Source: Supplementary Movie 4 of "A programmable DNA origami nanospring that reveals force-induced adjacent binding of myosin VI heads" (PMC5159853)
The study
The authors build a coil-shaped DNA nanospring that applies force to single motor proteins, and use fluorescence imaging to follow the motor domains (heads) of human myosin VI, with and without load.

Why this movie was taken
It belongs to the no-nanospring control. Purified recombinant human myosin VI monomers (made in insect cells, with the cargo-binding domain replaced by a SNAP-tag) were joined into dimers by hybridising attached DNA strands. One monomer carries a quantum dot (Qdot 565) on its N-terminal head through HaloTag; its partner has no quantum dot. Actin filaments are fixed to PEG-coated glass. The related experiment used 2 mM ATP. This is a cell-free assay, imaged by TIRF microscopy. Single greyscale panel, 25 by 26 pixels; light comes from Qdot fluorescence. Recorded at 30 Hz; if every file frame is one camera frame, 140 frames last about 4.6 s. The caption says "×20 play". No clock or scale bar is known.

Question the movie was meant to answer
How does a DNA-coupled myosin VI dimer behave on actin without the nanospring attached?

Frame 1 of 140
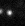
The system is a single engineered myosin VI dimer on an actin filament fixed to glass. Two motor domains, each on its own lever arm, are joined through hybridised DNA strands in place of the native cargo-binding domain. From other work, myosin VI walks toward actin's pointed (minus) end, opposite to most myosins: ATP binding releases the rear head from actin, the still-bound head's lever swing carries its partner forward, and phosphate release accompanies the new head's strong binding. Slow ADP release keeps each head attached long enough for the dimer to remain on its track. The labelled head should then alternate between dwelling and advancing, by roughly 70 nm in hand-over-hand walking, or by shorter moves in inchworm-like stepping. With no nanospring pulling back, this control asks how the dimer behaves unloaded.

At the start, one Qdot-bearing head is held close to the glass, probably bound to actin, since its light forms a compact, bright spot rather than a smear. A second Qdot, cut off by the field's edge, probably marks another molecule. The spot's width is set by diffraction, far larger than a head, and the partner head and actin are unseen, so one frame cannot reveal the walking direction or nucleotide state.

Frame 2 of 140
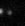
The labelled head most likely stays where it was on actin while its Qdot falls partly dark. In one frame, about 33 ms if file and camera frames match, its light drops to well under half, yet the remaining signal sits at nearly the same place. The neighbouring Qdot does not dim and even brightens slightly, which argues against a loss of focus or illumination affecting both.

The likeliest cause is blinking: from other work, a Qdot that gains a net charge loses its excitation energy as heat, and a dark spell covering part of an exposure leaves a weak spot. A head that had let go and was swinging on its tethered partner could also dim by rising in the evanescent field, but a reach of tens of nanometres would probably not cost this much light. No step is resolved, and dimming alone is not evidence of detachment or of the ATPase cycle.

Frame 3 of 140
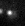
The labelled head is still at its place on actin, and its Qdot has returned to full emission. The light recovers within one frame as a compact spot almost exactly where the weak signal was, which supports the earlier reading of a brief blink. A head that had detached and rebound at a new actin site, some 70 nm ahead in a hand-over-hand step, should usually leave a lasting displacement; the small offset here cannot be told from localisation error on the dim frame. The head is therefore probably in a dwell, strongly bound while it holds ADP or waits for ATP, though its nucleotide state is not visible and the unlabelled partner could have moved unseen.

A faint, diffuse glow has appeared beside the head. It may come from a Qdot, free or carried by an unbound motor, diffusing through the evanescent field and smeared during the exposure, but one frame cannot separate that from fluctuating background.

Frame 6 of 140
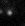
The labelled head is still in its dwell: its Qdot keeps the same centre on actin over these roughly 100 ms, with no lasting displacement. This fits known kinetics. In other work, myosin VI releases ADP only about five times per second even with plentiful ATP, so a head commonly stays bound for a few hundred milliseconds. The unseen partner could have moved meanwhile.

The Qdot brightens, then loses a clear part of its light by the end without moving, which probably reflects fluctuating emission. The neighbouring Qdot also fades, starting a frame earlier, so a shared focus or illumination change may contribute, and neither change shows that a head detached.

The diffuse glow reappeared on the other side of the head one frame later, then largely faded. That relocation strengthens the idea of an unbound Qdot, or a motor carrying one, diffusing past near the glass, although it may be more than one particle.

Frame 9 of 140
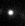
The labelled head has probably just taken its first visible step. Its Qdot regains full brightness in place, so the head was still at its old actin site through frame 8. In the next frame, about 33 ms later, the spot has jumped clearly away from the neighbouring Qdot. This shift is many times larger than the earlier jitter, and the spot remains compact and bright, as expected if the head has already rebound. The neighbour fades in the same frame while the head stays bright and sharp, which weakens the idea of a shared focus change, but it is now too faint to serve as a reference, so stage drift is not yet excluded.

Probably ATP freed this head from actin, and the bound partner's lever arm and a brief diffusive search took it to a new site faster than one exposure. At least 0.27 s of waiting before the jump fits slow ADP release. If the spot's width is set by diffraction, the jump is very roughly 50 to 80 nm, about what hand-over-hand walking predicts for one head. That scale is only an estimate, and later frames must show that the step lasts and whether it was forward.

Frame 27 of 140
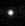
The labelled head has settled into a longer dwell at its new actin site. Its Qdot stays compact and bright within a small fraction of the step length for about 0.6 s, with no further step in any frame. The displacement seen at frame 9 therefore lasts. The neighbouring Qdot, when it flares at frames 24 and 25, lies where it did at the start, so the head really moved relative to the glass and the jump was not stage drift. Its direction along actin is still unknown.

Strong binding with slow ADP release probably holds the head here. At about five releases per second, 0.6 s is long for one cycle but plausible if, in hand-over-hand walking, the unlabelled partner must step before this head moves again. That partner step is invisible here, and a temporarily inactive or stuck head would look the same.

The neighbour is otherwise weak and is dark again by frame 27. Because it reappears in place, blinking is more likely than movement out of the field.

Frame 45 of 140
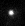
The labelled head makes a second, smaller move and then dwells again. Its Qdot holds its site through frame 28, shifts between frames 28 and 29 by a little under half the length of the first step, and then keeps its new place for the next 0.5 to 0.6 s. A shift completed within about 33 ms and followed by a plateau fits release and rebinding better than slow drift. However, the neighbouring Qdot stays too faint to provide a reference, so a sudden small movement of the stage or filament remains possible.

In other work on Qdot-labelled myosin VI, most forward steps are large, with the heads left about 36 nm apart, but some are short, inchworm-like moves in which the head lands beside its partner rather than passing it (PMC3601099). That could apply here, but the Qdot could also have swung on its linker when the unseen partner stepped and changed the strain between the heads.

Diffuse glows come and go between frames 32 and 43 without displacing the head, probably unbound Qdots or motors passing near the glass.

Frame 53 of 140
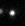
The labelled head has probably taken another full step. Its Qdot holds its place through frame 48, then lies nearly one full step farther on at frame 49, where the spot is already compact and bright. It dims a little at frames 47 and 48, but all its light still comes from the old site, so this is flicker rather than sign of a head already moving. The crossing took less than one exposure.

The jump resembles the first in size and again points away from the neighbouring Qdot, so directed walking now explains the record better than random rebinding. The wait of roughly 0.67 s since frame 29 fits slow ADP release on both heads, with an unseen partner step between, and argues against an inactive or stuck head.

The neighbour lights up at frames 48 and 53 in the place it held at the start, so stage drift explains neither this jump nor the smaller move at frame 29, and its absence was blinking. By frame 53 the labelled Qdot has begun to edge slightly farther forward, too little for a step so far.

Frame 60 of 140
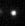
The labelled head has probably taken another full step, after a small forward shift during its dwell. Between frames 52 and 54 its Qdot edged forward by about a third of a step and then held there through frame 58. The neighbouring Qdot, lit at frame 53, had not moved noticeably, so stage drift is unlikely. The unseen partner may have stepped and tilted the bound head or its Qdot linker, or the head may have rebound a few actin subunits farther on; neither is established.

At frame 59 the Qdot is dim and lies roughly midway, and by frame 60 it is compact and bright a little over one step length beyond its old place. The midway spot is what results if the head left its old site and bound the new one within that single exposure, giving light from both. No unbound search is needed to explain it. About a third of the light is missing, more than motion alone would probably cost, so blinking may contribute.

The dwell lasted about 0.3 s, half the previous one. Such variation is expected if random ADP-release events on each head set the timing. Another large move in one direction strengthens the case for processive walking, probably hand-over-hand, though the partner remains unseen.

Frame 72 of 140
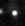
The labelled head has probably stepped forward again after another dwell, continuing its processive walk. Its Qdot keeps the position reached at frame 60 through frame 69, confirming that the earlier jump was a lasting step. At frame 70 it lies about a third of the way to the next site, and by frame 71 it is there, one full step farther from the neighbouring Qdot. Frame 70 keeps its full brightness, so the simplest reading is that the head switched sites late in that exposure and its light is an average of the two. A separate shift caused by the partner need not be invoked, and here a step crossed without any dimming.

The dwell of about 0.33 s is close to the last one and fits two sequential ADP releases, one per head, at about 0.2 s each. The neighbour flickers but keeps its place between frames 62 and 72, which excludes stage drift as the cause.

Three successive moves of similar size in one direction favour hand-over-hand walking over inchworm-like steps, which makes the half-sized move at frame 29 the exception. Without a pixel size or a labelled partner, this remains an inference.

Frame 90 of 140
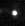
The labelled head remains strongly bound at the site it reached by frame 72, so that advance was a lasting step and the dimer is now in another long dwell. Over about 0.6 s its Qdot stays bright and compact, moving no more than localisation jitter in the frames sampled, although a very brief excursion could be missed.

A dwell this long needs no special pause. If each head releases ADP about five times per second and both must do so in turn, roughly one dwell in five would exceed 0.6 s. The partner may have stepped during this time, unseen. If it did, the resulting strain change barely moved the Qdot, which weakens my earlier guess that partner steps caused the half-sized shift near frame 30. A temporarily inactive head would look the same until it moves again.

The neighbouring Qdot blinks in place, and a diffuse glow beside the head at frame 75, probably a passing Qdot or motor, does not dislodge it.

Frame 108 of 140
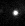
The labelled head has probably taken another forward step, ending its longest dwell so far. Its Qdot holds the same site through frame 106, lies about halfway along at frame 107 with its brightness unchanged, and by frame 108 is one full step farther from the neighbouring Qdot. As in the step at frame 70, the midway spot is what a head switching sites within one exposure would give, so the crossing itself was too quick to resolve. Its size and direction match most earlier steps, so the head was not permanently stuck.

The dwell lasted about 1.2 s. Two sequential ADP releases at about five per second each would give one this long only about 2% of the time. Chance remains possible, but the dimer may have paused or may cycle more slowly than assumed. A head that let go and rebound at its old site could also hide here, although earlier high-speed tracking reportedly never saw a detached leading head do so (PMC3601099).

A diffuse glow spreads beside the head at frames 105 to 107 while its own spot stays compact, so this is probably another passing Qdot or motor, with no evidence that it triggered the step. The neighbour is too faint at frame 108 to exclude drift precisely, and later frames must show that the new position lasts.

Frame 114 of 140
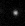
The labelled head stays bound at the site it reached by frame 108, which confirms that the last jump was a lasting step rather than a brief excursion. Its Qdot holds one position for about 0.2 s, and the neighbouring Qdot brightens at its usual place at frames 109 to 110, so stage drift does not explain the advance. Another dwell has therefore begun, with the head probably waiting on ADP release while any move by the unlabelled partner goes unseen.

At frame 114 the Qdot loses nearly half its light within one frame. The Qdot was also dim during the jump at frame 59, but there it lay midway between sites, whereas here it stays centred on the old site, and the jumps at frames 70 and 107 crossed at full brightness. A partial blink is the simplest reading. The neighbour is also dark, but it flickers often, and the labelled spot is as sharp as before, which speaks against a focus change. Release at the very end of the exposure cannot be excluded, but no step is visible yet.

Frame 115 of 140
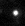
The labelled head is still bound at the actin site it reached by frame 108, and the dimming at frame 114 did not lead to a step. Its Qdot returns to full brightness within one frame, about 33 ms, with its centre shifted by no more than localisation jitter, whereas a full step moves it more than ten times as far. This supports a partial blink and makes release at the end of the previous exposure unlikely, although a head that let go and quickly rebound to the same site would look the same.

The neighbouring Qdot stays close to dark, so it does not recover together with the head, and the head's spot kept its sharpness while dim. A shared loss of focus or illumination is therefore unlikely. As at frames 2 and 6, the head's light dipped without a step, so dimming alone is a poor sign of detachment, and the dim spot during the jump at frame 59 may also have been partly blinking. The current dwell, at least about 0.2 s so far, is unremarkable for slow ADP release.

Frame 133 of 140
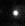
The labelled head remains bound at the actin site it reached by frame 108, extending this dwell to at least 0.8 s. Its Qdot keeps the same centre to within localisation jitter in every frame, and the neighbouring Qdot shines at its usual place from frame 118 to 123, so drift is not masking a step. The labelled head's Qdot dims slightly around frame 124 without shifting and soon recovers, which is ordinary flicker.

Two sequential ADP releases at about five per second would outlast 0.8 s less than one time in ten. Coming straight after the 1.2 s dwell, this makes simple chance less convincing, though still possible with so few steps. This dimer may cycle more slowly than assumed, or it may have paused, perhaps by touching the glass. The partner's state remains unseen. The head's continued attachment nevertheless fits a processive motor that waits without leaving its track.

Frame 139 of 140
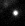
The labelled head stays bound at the site it reached by frame 108, so the dimer is still on its track. Its Qdot remains bright and compact in every frame from 133 to 139, with its centre moving no more than localisation jitter. This dwell is now just over 1 s and unfinished. Two ADP releases at about five per second would last that long only about 3% of the time. The whole record is slow by that measure, though: about eleven moves would be expected in 4.6 s, and only six or seven occurred. A dimer that cycles slowly throughout would give such waits fairly often, so a special pause is not needed, and one molecule cannot settle it.

A diffuse glow appears well away from the head at frame 139, probably an unbound Qdot or motor passing near the glass.

Across about 4.6 s, the head made five full-sized moves, one half-sized move and one smaller forward shift, with no backward step. This fits processive, probably hand-over-hand walking without the nanospring, but the unseen partner and uncertain scale leave the stepping mode unproven.

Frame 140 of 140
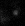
The labelled head either stays bound while its Qdot blinks, or leaves actin partway through this last exposure. The Qdot loses about three quarters of its light within one frame, about 33 ms, and the weak remainder stays centred on the site held since frame 108, with no clear shift toward the next site. Partial blinking is the simplest reading, because the dips at frames 2, 6 and 114 all recovered in place.

Release of both heads from actin would look similar: the Qdot would shine at the old site until the dimer diffused away. The faint, diffuse patch some distance from the head could be a passing Qdot or motor, but similar glows appeared throughout, so it cannot be linked to this dimer.

With no later frame to show recovery or loss, binding is secure only through frame 139. The evidence for directed, processive stepping before then is unchanged.

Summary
A myosin VI dimer walks by turning ATP hydrolysis into alternating head release and rebinding. In other work, the bound head's lever swing and a diffusive search place the freed head on actin, while slow ADP release keeps the dimer attached. Here one head carries a Qdot, so only its moves are visible; the partner and actin are not. Assuming one file frame per camera frame, the head took a full step at 0.3 s, a half-sized step at about 0.95 s, and full steps at 1.6, 2.0, 2.3 and 3.6 s, with a shift of about a third of a step at 1.75 s. If the spot's width is set by diffraction, a full step is very roughly 50 to 80 nm, the range expected for one head in hand-over-hand walking. All moves led away from the neighbouring Qdot, with no backward step. Dwells lasted about 0.3 to 1.2 s, and the last exceeded 1 s. The flickering neighbour kept its place from start to end, so drift does not explain the moves. Several dimmings recovered in place, so they were probably blinks. At frame 140 the Qdot dimmed again at its old site, and whether the dimer detached is unknown.

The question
The movie answers partly. Without the nanospring, this DNA-coupled dimer walks processively, in discrete steps and one direction. The jumps completed at frames 9, 49, 60, 71 and 108, each followed by a lasting advance, show this. The large, similar steps favour hand-over-hand walking, with the smaller move at frame 29 as a possible exception. Other work on Qdot-labelled myosin VI also found mostly large forward steps mixed with some small ones and occasional backward steps (PMC3601099); no backward step occurred here. The unseen partner and uncertain scale leave the stepping mode unproven. The movie does not show filament polarity, so travel toward the pointed end is assumed. One molecule cannot give a typical speed or run length, or show what load changes.

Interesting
1. The last two dwells, 1.2 s and over 1 s, were the longest, but the dimer was slow throughout: six or seven moves in 4.6 s, where two ADP releases per move at about five per second would give about eleven. Slow cycling of this dimer, for instance in a cool assay, explains both better than a special pause. Confidence is low with so few steps. Dwell distributions from many dimers at several ATP and ADP concentrations and temperatures would test this.

2. The half-sized move at frame 29 and the smaller shift near frame 53 could be inchworm-like steps, or strain changes when the partner stepped. The neighbour lay in the same place before and after both, so confidence that the spot moved is high; confidence in any mechanism is low. Labelling both heads in different colours would separate these.

3. The Qdot lay between sites at frames 59, 70 and 107. At frames 70 and 107 it kept its full light, as expected if the head simply switched sites within one exposure, so the dimming at frame 59 was probably a blink and not a sign of an unbound search. The search itself is too fast for this recording. Earlier work followed myosin VI heads with gold particles at high speed (PMC3601099 describes this); doing the same with the DNA-coupled dimer could resolve the unbound state.

